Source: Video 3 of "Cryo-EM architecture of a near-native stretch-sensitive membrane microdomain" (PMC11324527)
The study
The authors examine how Pil1, a BAR-domain protein that coats furrows in the budding yeast plasma membrane, interacts with the lipids beneath it. They combine cryo-EM, simulations and reconstitution with purified protein and defined lipids.

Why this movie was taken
It is an example of a fluorescence recovery after photobleaching (FRAP) assay. No cells are present. A preformed lipid nanotube made with PI(4,5)P2 and sterol was incubated with purified Pil1-mCherry (200 nM, 30 min in the methods), then a small protein-coated region was bleached. Three panels show the same tube: top, cyan, TopFluor-cholesterol (1%), a fluorescent sterol; middle, magenta, Pil1-mCherry; bottom, yellow, Atto647N-DOPE (0.1%), a control lipid. The white box in the top panel is not explained; it probably marks the bleached region. Wide-field microscopy; the methods give one image every 0.5 s; the printed clock runs from 0 to 60 s. Whether all three channels were recorded at every time point is not stated. Scale bar 5 µm. A companion movie uses tubes without PI(4,5)P2.

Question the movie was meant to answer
How mobile is the fluorescent sterol in a Pil1-coated tube containing PI(4,5)P2, and how do the protein and control lipid signals behave over the same period?

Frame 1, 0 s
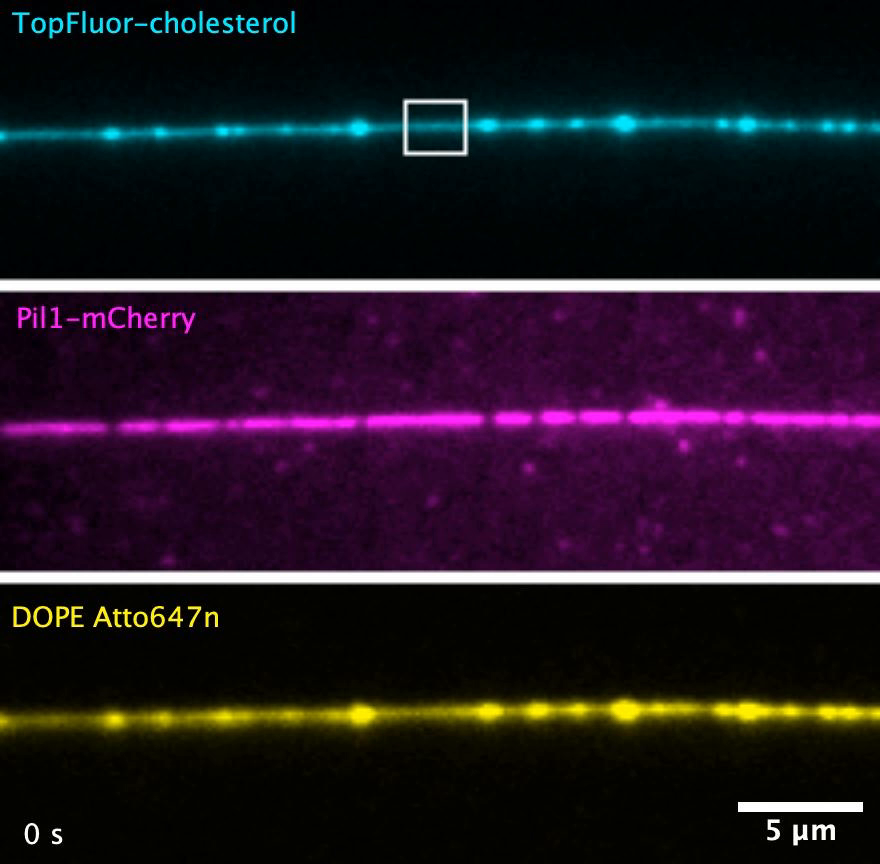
Pil1, a BAR-domain protein, has assembled into a coat on a lipid nanotube, a cell-free stand-in for the furrowed eisosome membrane of yeast. From other work, Pil1 dimers pack into a helical lattice whose positively charged surface and amphipathic helices engage the lipids beneath, especially PI(4,5)P2. The experiment asks whether that lattice restrains sterol: bleached TopFluor-cholesterol can recover only if unbleached molecules diffuse in along the tube, while Atto647N-DOPE serves as the control lipid.

The coat is already extensive but discontinuous. Pil1-mCherry forms stretches up to several micrometres long, separated by short gaps, and many gaps coincide with the brightest spots of both lipid dyes. The uncoated membrane there probably bulges, holding more lipid per unit length, while Pil1 keeps its segments narrow; dye exclusion from the coat could also contribute. Because both dyes brighten at the gaps, dim coated segments alone do not show selective sterol depletion.

The boxed region lies within one coated segment about 4–5 µm long, flanked by lipid-rich gaps. TopFluor-cholesterol still runs through it at close to the level of the adjoining coated membrane, and Pil1 is unbroken, so this is probably the state before bleaching. One frame cannot reveal mobility.

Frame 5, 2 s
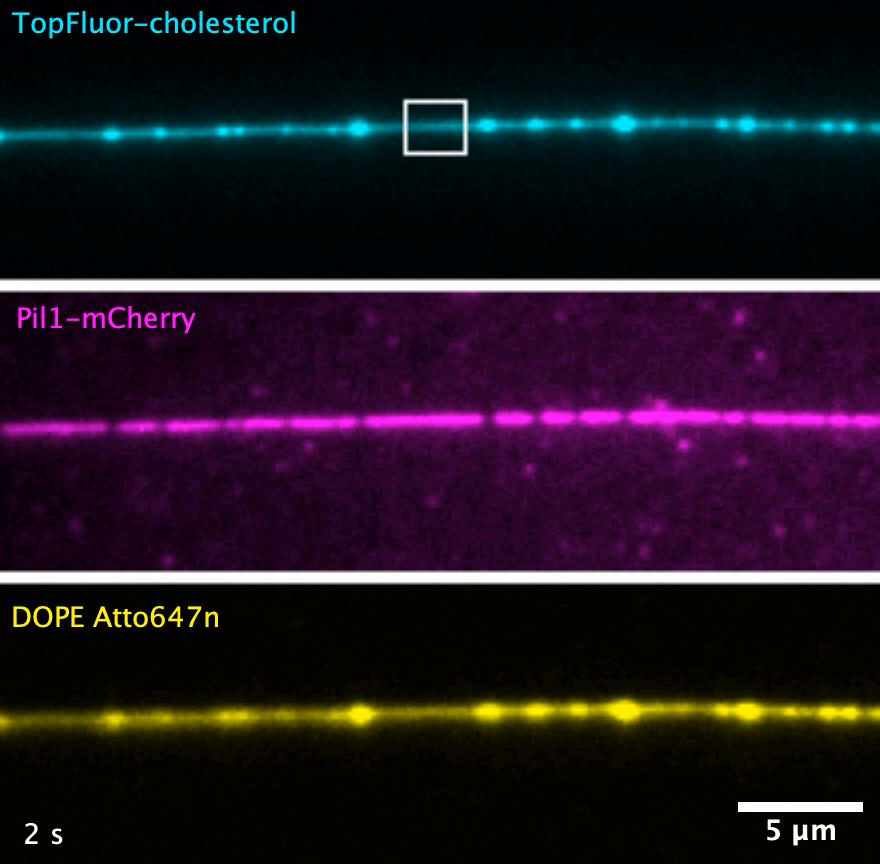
The tube and its Pil1 coat hold steady over these 2 s, with no sign of bleaching yet. TopFluor-cholesterol still runs through the boxed segment at about its starting level, and neither Pil1-mCherry nor Atto647N-DOPE shows a lasting change there, so this interval serves as a baseline.

The Pil1 segments keep their ends, and the gaps neither close nor shift visibly. The lipid-rich spots likewise stay in those gaps. If these are bulges, as suggested earlier, the stiff coat edges on either side probably hold them in place, though contact with the support could also do so.

This stability concerns the coat's arrangement, not the mobility of individual molecules. Sterol and DOPE could be exchanging rapidly along the tube while their overall distribution stays the same, and Pil1 subunits could also be swapping unseen. Only a bleach, which makes one population distinguishable, can separate a trapped sterol from a freely diffusing one.

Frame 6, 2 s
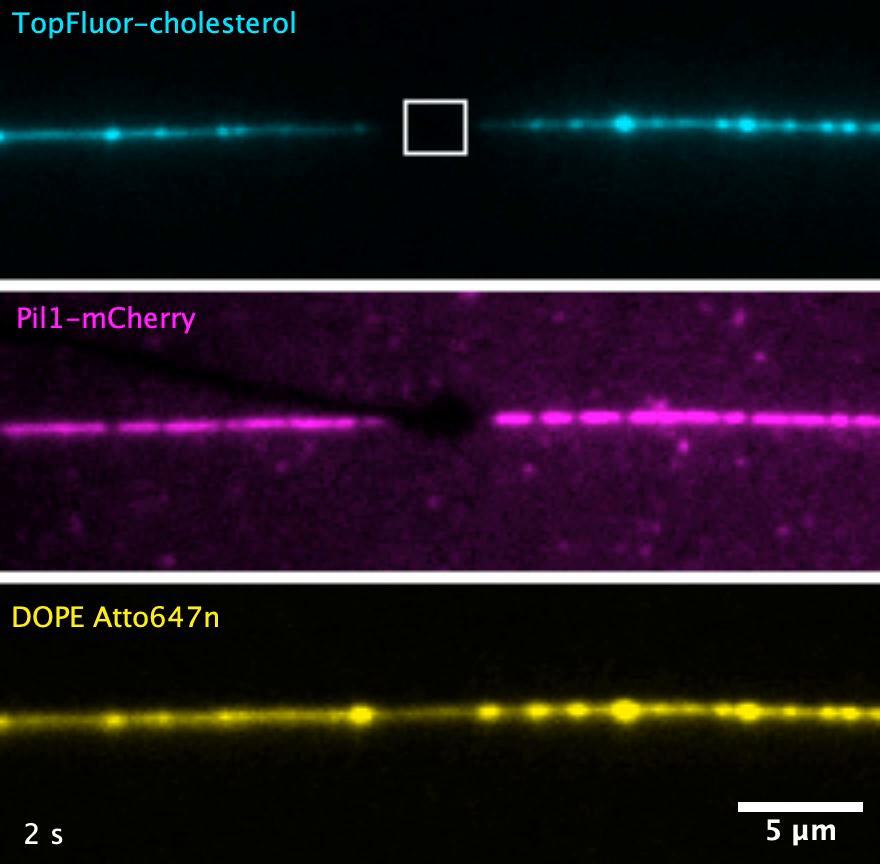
The bleach has now destroyed the TopFluor and mCherry fluorescence across most of the central coated segment, creating the marked population the assay needs. Atto647N-DOPE still runs unbroken through the segment, only somewhat dimmer, so the tube survives and the sterol dye was bleached, not lost with the membrane. The DOPE may have absorbed little bleach light or partly refilled already. Pil1 probably still coats the segment unseen: the dark streak leading to it through the background mCherry looks like the laser's path.

The sterol loss spreads wider than the Pil1 loss. TopFluor-cholesterol fades gradually on both sides, including at the flanking lipid-rich gaps where DOPE stays bright, while Pil1 ends sharply beside the segment on one side and leaves a faint remnant on the other. Sterol may therefore have exchanged along the tube during the bleach while Pil1 stayed put, although stray light bleaching TopFluor more readily could give the same gradient. Recovery will be the real test.

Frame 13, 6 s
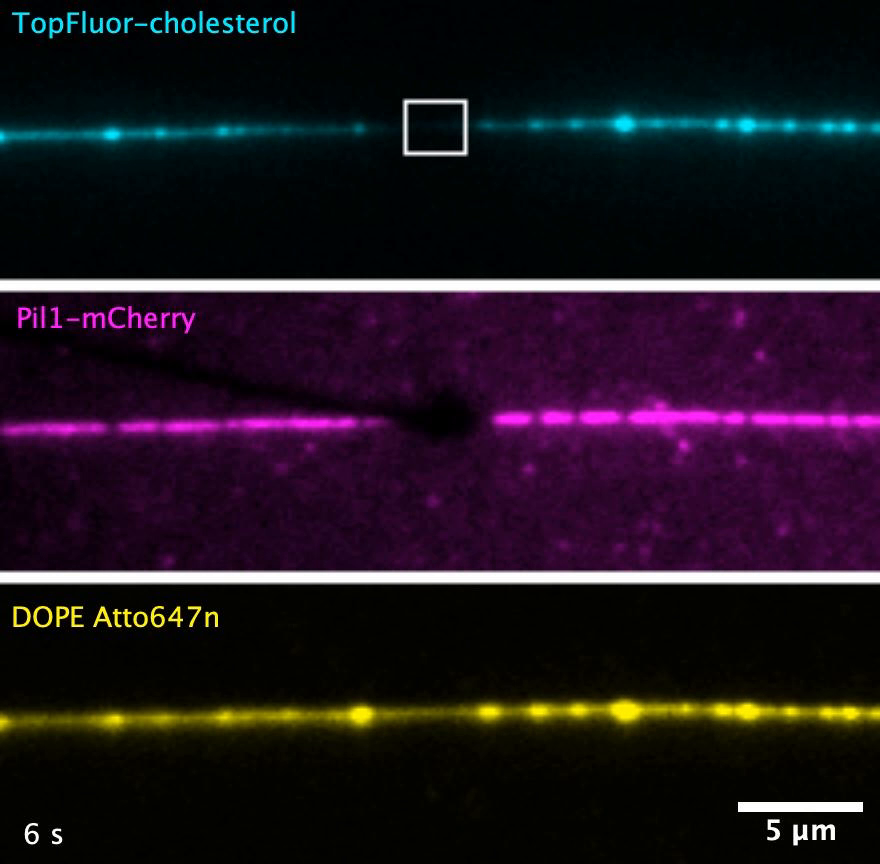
Unbleached TopFluor-cholesterol is starting to move back into the bleached stretch from both sides, so at least some sterol can travel along the tube. The sterol signal regains a little strength at the lipid-rich gaps flanking the segment, and by 6 s a very faint trace crosses the boxed membrane itself. The change builds gradually and remains far below the starting level.

Pil1-mCherry does not return: the edges of the bleached zone stay where they were, and the streak through the background stays dark. Bleached subunits are therefore not visibly trading places with neighbours or with protein from solution, as expected if Pil1 is locked in a lattice. Atto647N-DOPE is essentially unchanged, still continuous through the segment.

Slow sterol return does not yet prove that Pil1 or PI(4,5)P2 retains it. Even a freely diffusing lipid (typically around 1 µm²/s or faster) needs several seconds to refill a zone this long, and the adjoining membrane was partly bleached too.

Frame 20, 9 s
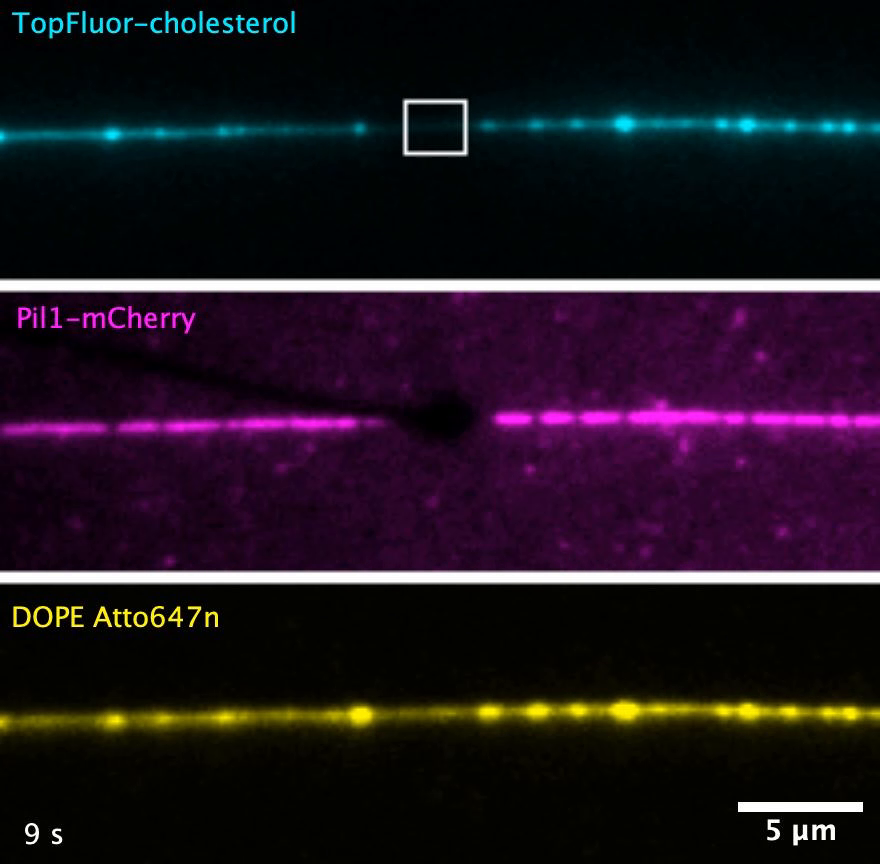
Unbleached TopFluor-cholesterol keeps flowing in beneath the coat from both sides: over these 3 s the boxed membrane rises from about 12% to 20% of its pre-bleach signal, and the flanking gaps from about 30% to 40%. The box still looks nearly dark because this narrow coated membrane was dim at the start and holds less dye per length than the gaps.

The supply next to the segment is itself depleted, because the bleach halved sterol over some 11 µm of tube. Starting from that broad loss, diffusion at 1 µm²/s would restore about 25% in the box by now, so the lag is modest. In protein-free vesicles TopFluor-cholesterol moves nearer 10 µm²/s (PMC6709632), which would give well over half. Something on this tube therefore probably slows it, either the Pil1 coat or the alternation of narrow tube and bulges.

Atto647N-DOPE lost about a third of its signal in the segment and is edging back, from about 70% to nearly 80% relative to distant membrane, so DOPE too seems to move beneath the coat. Pil1-mCherry shows no recovery or edge movement.

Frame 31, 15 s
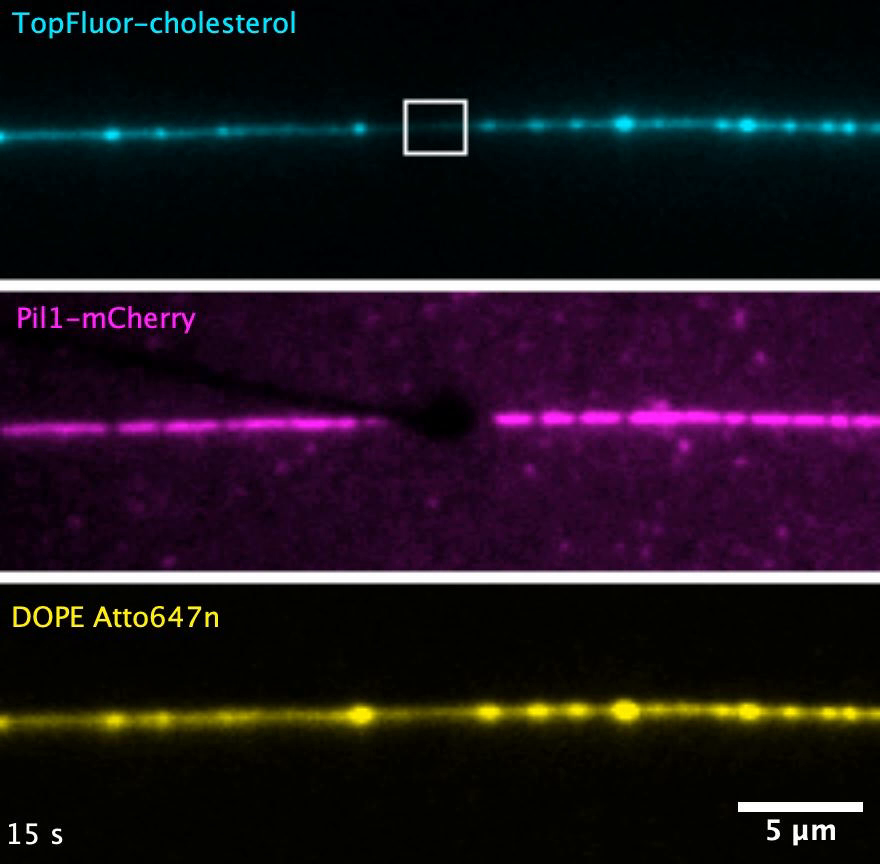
Sterol refilling continues: by 15 s TopFluor-cholesterol in the boxed membrane has reached about a quarter of its pre-bleach signal, up from a fifth at 9 s, and the flanking gaps have climbed to roughly half. A thin continuous thread now joins them, so sterol passes right through the coated segment from both ends.

The segment remains far dimmer than coated membrane farther out. From the broad starting loss, diffusion at 1 µm²/s would have restored about 36% in the box, so sterol is somewhat behind that rate and well behind its usual speed in protein-free membranes. Repeated contacts with Pil1 or with the lipids it gathers would slow it in this way, and bulges that must fill first would too. Whether some sterol is fully immobile cannot be told yet.

Pil1-mCherry stays unrecovered, with fixed segment edges. The bleached streak in the background also persists and its specks hold position, so much of that protein is probably stuck to the surface. It is not a freely exchanging pool, which makes the missing recovery a weaker test of exchange with solution. Atto647N-DOPE makes no further gain that stands out from its flicker.

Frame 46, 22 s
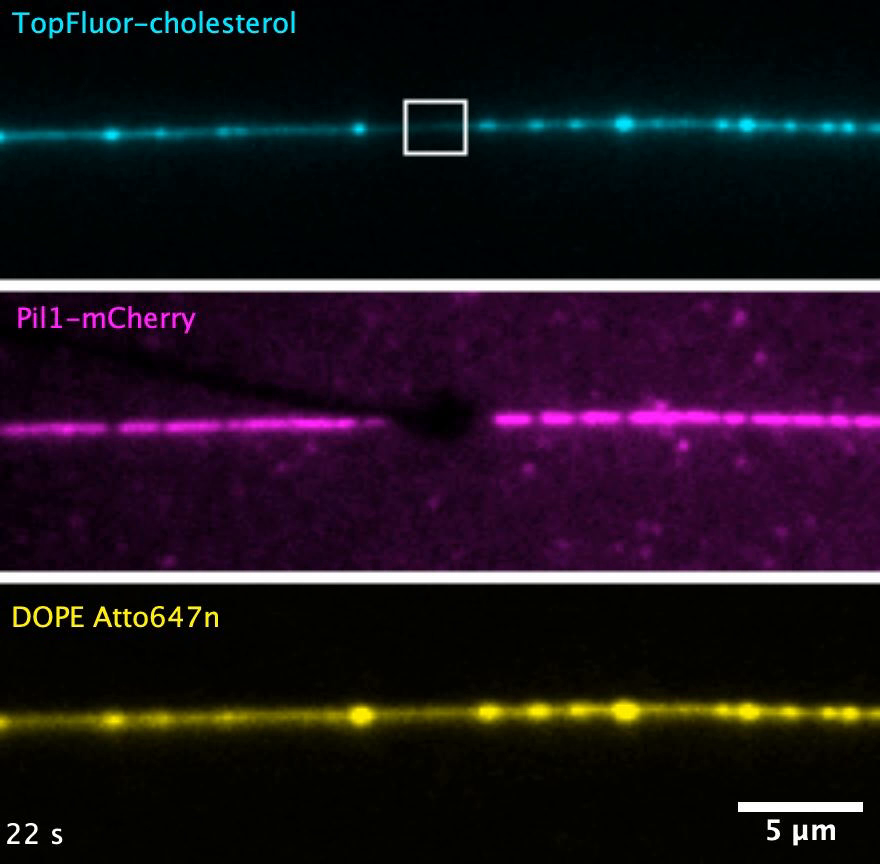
Sterol is still refilling steadily: over these 7 s TopFluor-cholesterol in the boxed membrane rises from about 26% to 35% of its pre-bleach signal, and both flanking gaps keep filling, to roughly 60–70%. By eye the box is only a thin thread, but it started as dim, narrow membrane, so the thread represents a real return.

From the broad bleach, diffusion at 1 µm²/s would have brought the box to about 44% by now, so sterol lags modestly. Slow exchange with Pil1-bound sites, a partly immobile pool, or bulges joined by narrow tube could each cause this.

Atto647N-DOPE offers a rough comparison. Relative to membrane elsewhere, its signal in the segment has climbed from about 69% just after the bleach to nearly 90%, so about two-thirds of its loss has been made good. DOPE therefore moves beneath the coat. Its bleach was shallow and narrow, however, and its signal flickers, so a faster refill does not by itself prove greater mobility than sterol.

Pil1-mCherry shows no recovery, and even the faint remnant at the bleach edge neither spreads nor fills in, consistent with subunits held in a fixed lattice.

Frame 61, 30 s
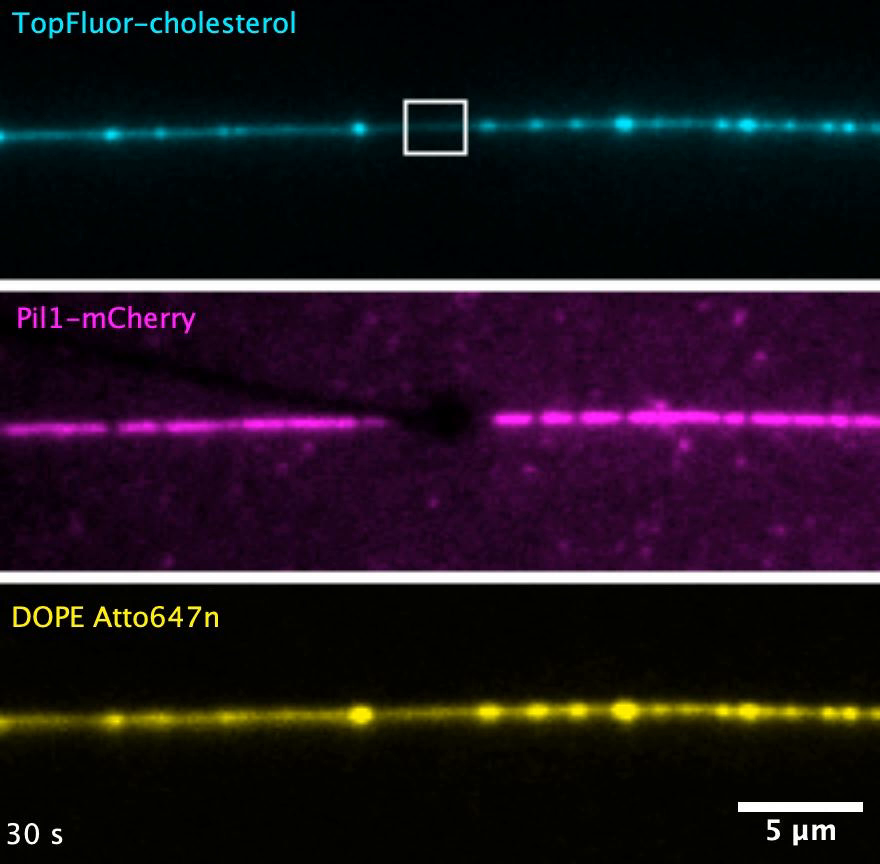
Sterol refilling now slows: over these 8 s TopFluor-cholesterol in the boxed membrane gains only about 2 percentage points, reaching about 37% of its pre-bleach signal, while the coated membrane nearer one flanking gap gains about 6. Distant membrane has dimmed by about 15% since the start, through imaging or by giving up dye to the bleached zone, so the raw signal may understate the return.

A slowing recovery does not by itself reveal a trapped pool, because diffusion along a tube naturally has a long tail, and the membrane next to the segment was depleted too. From that broad loss, diffusion at 1 µm²/s would restore about half the boxed signal by 28 s after the bleach. Sterol falls short of this even if the dimming is allowed for, so it is probably hindered, but it is not locked in place.

Pil1-mCherry remains unrecovered with its segment ends fixed, in sharp contrast to the lipids beneath it. Atto647N-DOPE holds at about 90% of its level relative to distant membrane.

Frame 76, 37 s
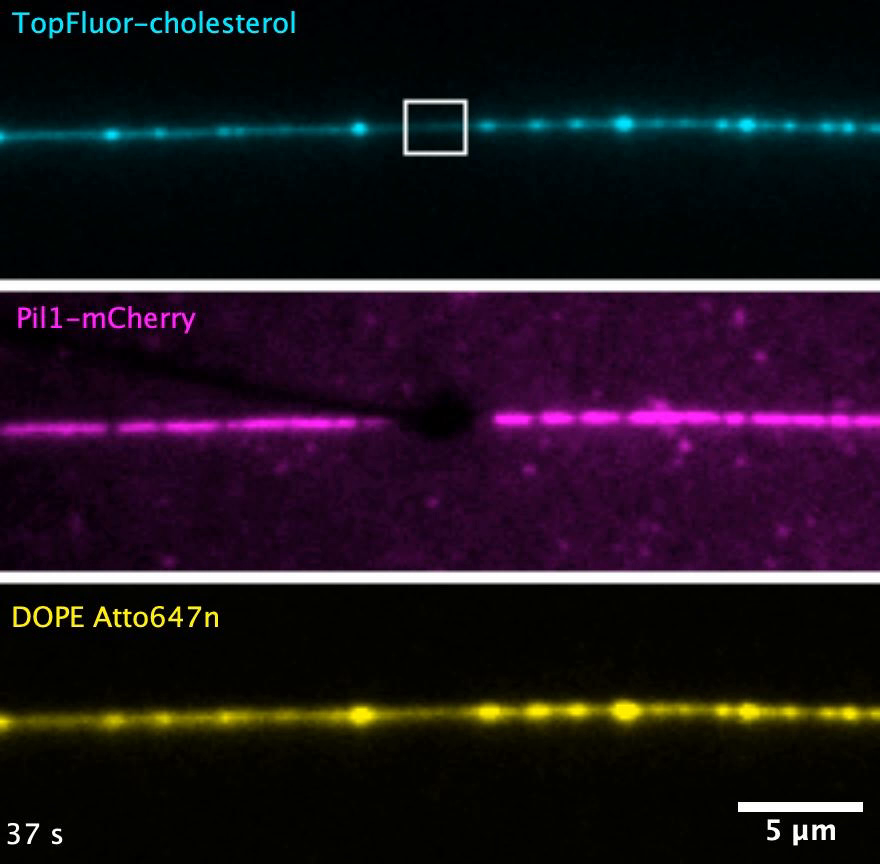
Sterol is still seeping into the coated segment: over these 7 s TopFluor-cholesterol in the boxed membrane rises from about 37% to 41% of its pre-bleach signal, a small gain but larger than the flicker. The gap on one side also gains slightly.

The distribution along the tube shows what remains to be evened out. Coated membrane outside the flanking gaps stands at a little over half of its starting signal, against about 48% just inside one gap and 41% in the box, so the slope left by the bleach has flattened greatly but not vanished. Some of the brightness difference across the gap was there before bleaching. The remaining slope fits sterol that is slowed beneath the coat, with or without some held for longer by Pil1 and its bound lipids. Delay by lipid-rich bulges is still possible.

Pil1-mCherry again shows no inward spread, even from its faint edge remnant, so coat subunits remain fixed on this timescale. Atto647N-DOPE in the segment stays near 90% relative to distant membrane.

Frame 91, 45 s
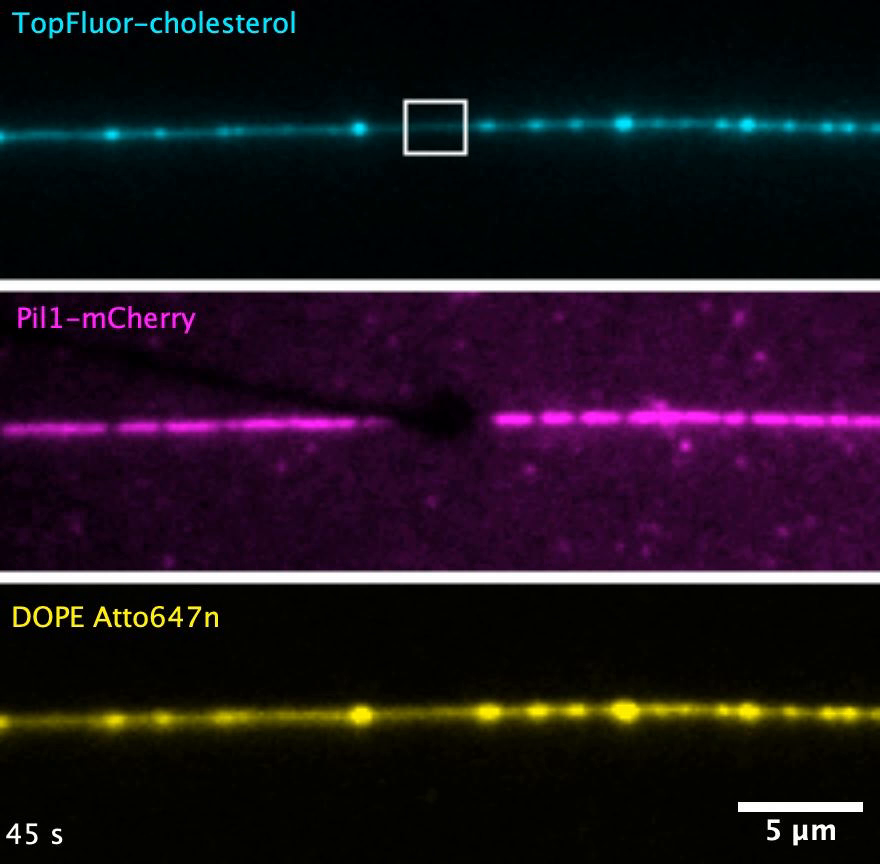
The sterol shows no resolvable change in the box over these 8 s: TopFluor-cholesterol stays at about 41% of its pre-bleach signal some 43 s after the bleach, and the flanking gaps gain only a point or two.

This stillness says little by itself, since even free diffusion would add only a few percent over this interval. The level reached is more informative. From the broad bleach, uniform diffusion at 1 µm²/s would have restored about 57% of the boxed signal, and at 0.1 µm²/s only about 19%. The observed level lies between, so sterol is slowed but a large share of it moves. A single population moving at roughly 0.5 µm²/s would fit, and so would faster sterol beside a minority held for long periods, and the box alone cannot tell them apart.

Pil1-mCherry remains unrecovered with fixed segment ends. Atto647N-DOPE in the segment is now about 93–95% of its level relative to distant membrane, so its shallow bleach has nearly refilled.

